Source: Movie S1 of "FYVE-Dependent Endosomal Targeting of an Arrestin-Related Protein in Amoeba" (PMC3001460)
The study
The authors characterise AdcA, one of six Dictyostelium proteins containing an arrestin domain. They study where it is located in the cell, what its separate domains do, and whether it can interact with ArfA, a small GTPase that is the only Arf family member in this organism.

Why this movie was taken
It is part of the description of where ArfA is found in living cells. Dictyostelium KAx-3 (parental strain) cells express ArfA tagged with GFP at its C-terminus and were left to adhere to coverslips in Labtek chambers. There is one greyscale panel and one fluorescence channel; brighter means more ArfA-GFP. No drug treatment is mentioned for this movie. It was taken on a Zeiss Axiovert 200 M microscope, one image every 0.25 s, 356 frames, so about 89 s in all; played at 30 frames per second it runs 7.5 times faster than real time. No clock or scale bar is visible in the frames supplied, and the scale is not stated.

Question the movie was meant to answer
Where in the living cell is ArfA-GFP found, what form do the labelled structures take, and do they change or move over time?

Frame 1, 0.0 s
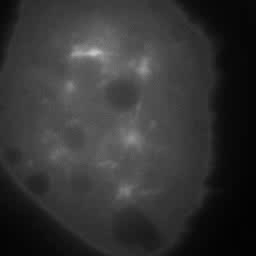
This Dictyostelium amoeba carries its only Arf GTPase, ArfA, fused to GFP, and the protein is split between a soluble cytosolic pool and a few internal membranes. In other eukaryotes, Arf-GDP is largely soluble. Exchange factors load GTP on a particular membrane, where Arf's N-terminal myristoylated helix inserts and Arf recruits coats such as COPI and clathrin adaptors; GAPs then trigger hydrolysis and release. The C-terminal tag leaves that N-terminal anchor free. A bright spot should therefore mark membrane where ArfA is concentrated, though GFP alone cannot show whether it is GTP-bound.

At the start, haze fills the cytoplasm, consistent with a large soluble pool. Against it stand one intense short bar, several blurred clusters and some fainter thin strands, one running beside a dark round compartment. The bar is probably a Golgi cisterna or stack seen edge-on, and the strands may be tubules drawn from Golgi or endosomal membranes, but no organelle marker confirms this. The dark round regions near the cell margin largely exclude ArfA and are probably vacuoles of the endocytic or contractile system. The central one holds more signal and could equally be the nucleus, although the thicker cell centre adds haze there. The cell edge shows no strong enrichment. Imaging every 0.25 s can now test whether these structures are stable or are remodelled and transported within seconds.

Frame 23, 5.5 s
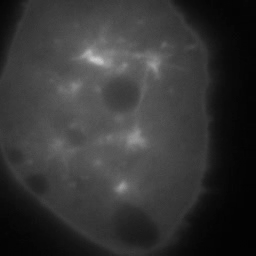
The ArfA-bearing membranes keep their places but change shape within seconds, as expected of a flexible membrane network. The brightest one, a straight bar for the first two seconds, has tilted and become kinked, with a pointed end. A brief loss of focus near 2.8 s means part of that tilt could be a different optical plane, but its outline keeps changing afterwards. This suits a Golgi ribbon or cisterna bending, although it remains unidentified.

The strand beside the dark vacuole-like compartment can now be followed from the lower cluster, around the compartment's flank, almost to the upper cluster, where fine new strands also spread toward the cell edge. These are probably membrane tubules pulled by motors along microtubules, but growth cannot be separated from strands entering focus. Another strand, beside the lowest cluster, is lost after the refocus. ArfA stays concentrated on the clusters throughout, so sites persist even if individual molecules exchange with the cytosol, which this movie cannot resolve.

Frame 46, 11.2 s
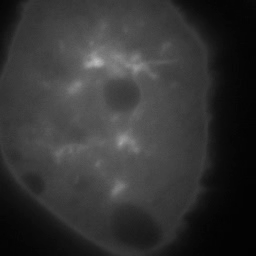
The ArfA-bearing membranes now behave like a network under pull: they put out strands, lose them and reshape within a second or two, while the clusters persist. The brightest element, first a kinked bar, bends more upright by about 8.5 s and gathers into a short-armed, then compact patch. The cluster across from it shifts toward it along the top of the dark compartment, which barely moves. As it shifts, this cluster shows a straight strand pointing to the cell edge and a shorter oblique arm.

Straight strands and star-like clusters suggest tubules drawn out by motors on microtubules, with tension relaxing when a strand detaches or retracts, but neither microtubules nor motors are labelled. The strand around the compartment fades to a short remnant, while a diffuse patch beside a smaller dark, vacuole-like compartment becomes a band reaching toward the lower cluster. Entry into or exit from focus could explain some of these changes. The large dark compartments show no clear emptying, and ArfA still does not visibly enrich at the cell edge.

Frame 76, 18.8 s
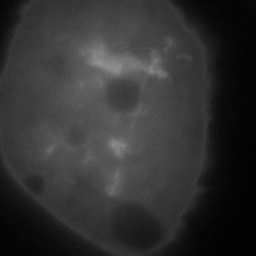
The ArfA membranes around the dark compartment now look joined: the patch on one side stretches into an oblique bar by 15 s, and by 16.2 s a continuous band links it to the branched cluster opposite. This suits a Golgi ribbon or tubulated endosome with flexible connections, though overlap could mimic continuity, and the band's later blurring suggests part of it leaves focus.

The branched cluster reverses its earlier shift and moves toward the cell edge, while its straight strand fades and small curved pieces lie apart near that edge. These may be carriers or tubules whose links are out of focus; no scission is resolved. The strand along the compartment's flank returns from 12.5 s, first rising from the lower cluster. By about 16 s it spans up to the branched cluster, and it then becomes thin and nearly straight, with its lower end passing beside the lower cluster instead of clearly joining it. Its earlier fading was therefore probably not permanent loss. It looks like a tubule under tension, perhaps along a microtubule. The lowest cluster elongates toward its neighbour, and the band beside the small vacuole breaks into weaker patches.

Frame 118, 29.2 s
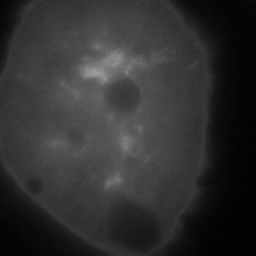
The ArfA membranes shift from one joined band toward several separate pieces, while the protein stays concentrated on them. The branched cluster stretches toward the cell edge, breaks up by 24 s, then gives out a thin straight strand that has largely faded by now. The main band gathers above the dark compartment and, from 27.5 s, resolves into two lobes. This suits a Golgi ribbon or tubular endosome whose connections loosen, although links may simply have left focus.

A small rod near the cell edge turns and drifts slightly outward for 10 s without a visible link, making a free tubular carrier more likely, but not certain. A long strand reaches from the patch beside the small vacuole toward the cell edge by 20 s and is short again by 22.2 s, probably a tubule extending and recoiling. The lowest cluster all but touches its neighbour near 20 s before drawing back. The flank strand joins the lower cluster, curves against the compartment, then disappears; that cluster briefly becomes star-shaped and then diffuse.

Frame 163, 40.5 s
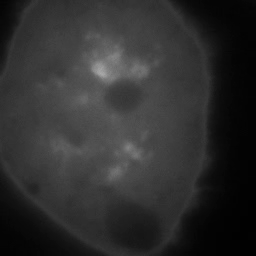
The ArfA membranes reverse the separation I described: they come together, then part again. By 33 s the two lobes above the dark compartment have merged into a broad patch, which by 35 s has a brighter rim and meets the branched cluster along the compartment's top. From about 37 s ArfA signal concentrates at one corner of the patch, and the branched cluster later rounds up apart from it. The corner climbs from about 2.1 to 2.6 times the peripheral cytosol while the total signal of the upper membranes stays level. This suits a Golgi ribbon or tubular endosome turning from edge-on to a fenestrated face-on view, then folding or stacking locally, with no need for new ArfA recruitment.

The free rod goes to the cell margin: its outer tip meets the plasma membrane at about 30.5-33 s, then the rod pivots alongside, shortens to a spot just inside and is gone by 36 s. A carrier docking there is plausible, but the edge does not visibly brighten, so fusion is unproven and breakup or loss of focus remains possible.

The two lower clusters reach toward each other until 36.8 s, then contract, ending closer together. The patch beside the small vacuole puts out a strand from about 37 s that is fainter but still extended now. A dark vacuole at the cell edge shrinks and dims steadily; with no sudden collapse, drift out of focus fits better than contractile vacuole discharge.

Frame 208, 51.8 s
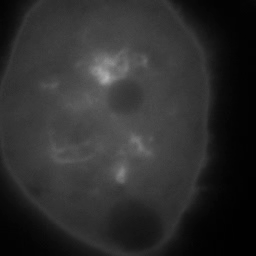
The main ArfA membrane opens into a lacy sheet, which supports my fenestrated, face-on reading: dark gaps appear within the patch by 48 s, and its brightest corner resolves into a small ring between about 45 and 50 s. This looks more like a perforated Golgi cisterna or tubular endosome than a solid aggregate. The focal plane shifts between about 43 and 48 s, but the gaps outlast that shift, so they are probably real. The branched cluster joins the sheet as an arc at 46–48 s, then is reduced to a small, nearly separate piece.

The bright corner puts out a short tail along the dark compartment at 42–42.5 s and again at 46–47 s, when it almost bridges to a bright spot beyond. That spot gives way to a diffuse patch by 49–50 s; cargo transfer is possible but unproven.

The patch beside the small vacuole changes most: its strand is drawn in by about 46 s, and after 48 s it spreads into long curved strands that form an open loop, probably tubules or the rim of a flattened sac. A faint strand now runs from the lower cluster to the underside of the dark compartment, not along the flank used earlier, so it need not follow the same path. The fading edge vacuole darkens again during the focal shift and then fades, so its earlier shrinkage was largely focus, not emptying.

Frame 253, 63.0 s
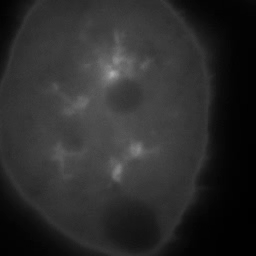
The ArfA membranes now show a clear tether. The lowest cluster extends toward its neighbour as the two draw apart, and by about 54–55.5 s a straight strand joins them. The strand is sharpest at 57.5 s, then the gap between the clusters shrinks by about a third, leaving a short, fainter link by 63 s. This suits a membrane tubule pulled taut and then relaxing, drawing its ends together; a motor or microtubule moving the clusters could do the same.

The lacy sheet above the dark compartment contracts around a persistent bright spot and, from 57.5 s, sends a strand away from that compartment, which lengthens and is still present at 63 s. The loop beside the small vacuole collapses into a small star, then branches again. Between these, a diffuse patch condenses into a bar, and a thin strand connects it to an apparently isolated piece nearer the cell edge. Separate-looking pieces can therefore be parts of one network, so I trust apparent free carriers less. Meanwhile the cell margin on the side of the small vacuole creeps outward while the opposite margin hardly moves, so the cell is slowly spreading that way. Some sharpening and blurring still reflects focus.

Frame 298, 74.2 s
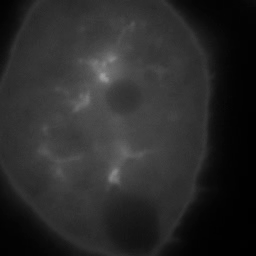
The ArfA membranes now spread into branched tubules, and a neighbouring vacuole may shape some of them. The faint dark compartment beside the looped patch widens between about 62 and 67 s and stays wide, while the ArfA strands form an arc along its border by 70–74 s. A filling contractile-vacuole bladder or swelling endosome could push the tubules aside, but a rounded compartment coming into focus would look similar. The arc need not be the vacuole's own membrane.

The tether between the two lower clusters thickens again by 65 s and can be followed through the whole interval, so it is a lasting bridge over these 11 s. From about 73 s the upper cluster loses its compact core and becomes a three-way junction, with the tether as one of its arms, as if its membrane were drawn into the arms, though defocus contributes.

Above the central dark compartment, the sheet opens into a V around its persistent bright spot. Its outward strand curls and shortens by about 70.5 s without clearly vanishing, then straightens into a long, thin strand pointing toward the cell edge by 74 s. The bar's link to its outer piece fades, so that connection is transient or hard to follow.

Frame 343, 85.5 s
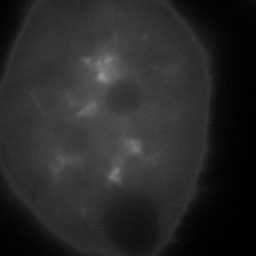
The ArfA membranes draw back from branched tubules into compact patches, while one long tubule comes apart. The strand from the sheet toward the cell edge forks by 76 s, and by 77–79.5 s it carries a sharply bent side limb. Near 81 s that limb separates from the bend; by 82 s it has contracted into a spot that stays isolated. Meanwhile the straight limb still attached to the sheet extends again at 83–84 s, then falls back to a stub by 85.5 s. This looks like tubule fission that releases a carrier, but a link too faint or out of focus would look the same.

The three-way junction regains a bright core by 78 s and is compact by 85.5 s as its side arm dims, so its loss of core was reversible. Its tether to the lowest cluster thins from about 82 s but stays faintly traceable. The V-shaped sheet closes around its persistent bright spot, and the bar briefly forms a hook with a curved strand.

The arc beside the small vacuole shrinks to short branches by 78 s while the vacuole-like area beside it is still visible, which weakens my suggestion that swelling shaped it. A new thin, straight strand near the cell edge, visible from 80 s, is probably another tubule.

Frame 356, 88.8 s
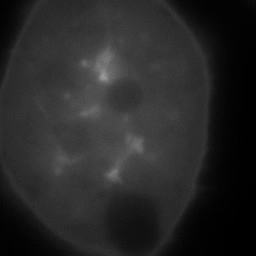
The ArfA membranes tighten the tether between the two lower clusters. The link, still faint at 85.5 s, becomes a distinct strand by about 87 s as the clusters move apart, continuing a separation that began near 80 s and has widened their spacing by about a third. At 54–57 s, too, the strand sharpened as the clusters separated, which suits one lasting tubule that is stretched thin, relaxes and is stretched again, perhaps along a microtubule. The upper of these clusters loosens from its compact form into a small, lobed patch.

Near the bar, the curved strand shrinks to a discrete spot by 87 s. This could be a tubule recoiling or pinching into a carrier, or its remainder defocusing. The bar itself thins and briefly stretches into a tail. The sheet's arms merge above its persistent bright spot, while its side piece rounds up nearly apart.

Over 89 s, ArfA stays cytosolic and concentrated on long-lived, Golgi- or endosome-like membranes that continually remodel. The central dark compartment they surround has kept its size, as a nucleus would, though a quiet vacuole is not excluded. The cell edge shows only a faint rim, slightly brighter than the cytoplasm next to it, so weak plasma-membrane association remains possible but unproven.

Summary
Dictyostelium ArfA divides between cytosol and selected internal membranes. In other eukaryotes, GTP loading inserts Arf into a membrane to recruit coats, and hydrolysis releases it; this reporter shows location, not nucleotide state. Throughout the 89 s, ArfA-GFP fills the cytoplasm and concentrates on several clusters that persist while their membranes remodel. Signal falls smoothly by about a fifth, probably bleaching, but the brightest membranes start and end at about 2.6–2.7 times peripheral cytosol, so there is no sign of a lasting net release.

The bright bar at 0 s kinks by 5.5 s and becomes compact by 11 s. A band joins it to the branched cluster at about 16–21 s, breaks up by 24–29 s, merges by 33–35 s and separates again by 40.5 s. A free rod touches the cell margin at 30.5–33 s and vanishes by 36 s. Between 46 and 52 s the main patch shows gaps and a small ring, as in a fenestrated cisterna or tubular endosome. A strand links the two lower clusters from about 54 s to the end. Branches spread by 74 s and largely retract by 85.5 s, when one long tubule has left an isolated spot. Motors, microtubules and membrane tension probably drive this, but none is labelled, and focus changes exaggerate some events. The cell also spreads slowly at one margin.

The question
The movie answers partly. It clearly shows ArfA-GFP in the cytosol and on internal structures, with only a faint rim at the cell edge (0, 18.8, 40.5 and 88.8 s). The labelled structures include bars, patches, lacy sheets, thin tubules and small spots. They move and change shape within seconds: compare the bar at 0 s, the joined band at 18.8 s, separated patches at 40.5 s, and branches at 74.2 s. Their form suits Golgi or tubular endosomes, but without a marker the movie cannot identify them. Nor can it prove fission, fusion or ArfA exchange, because single-plane imaging can mimic these.

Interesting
1. The link between the two lower clusters lasts about 35 s. It is drawn thin and sharp as they separate (54–57, 80–89 s) and shortens as they approach (58–63 s). It could be one elastic membrane tubule, or clusters and tubule moving along a microtubule. The lasting link is fairly certain, the mechanism is not. Fast volumetric imaging with labelled tubulin, FRAP across the link, and nocodazole would help.

2. One corner of the sheet, beside the central dark compartment, becomes bright from about 37 s and keeps a bright spot to the end, while its surroundings reshape. It brightens without a rise in the upper membranes' total signal, which favours folded or stacked membrane over new ArfA recruitment. Its persistence is clear, its meaning is not. Imaging ArfA with a membrane marker and a COPI or clathrin-adaptor marker, plus FRAP, would separate these.

3. ArfA occupies several separated clusters around a central dark compartment of constant size. If that is the nucleus, Golgi-like membrane against it would be near the centrosome, which in Dictyostelium is nucleus-associated (PMC8467581). The other clusters could be extended Golgi, Golgi bodies of further nuclei, or endosomes. The spread is clear, the identity uncertain. Golgi, endosomal, centrosomal and nuclear markers with z-stacks would decide.

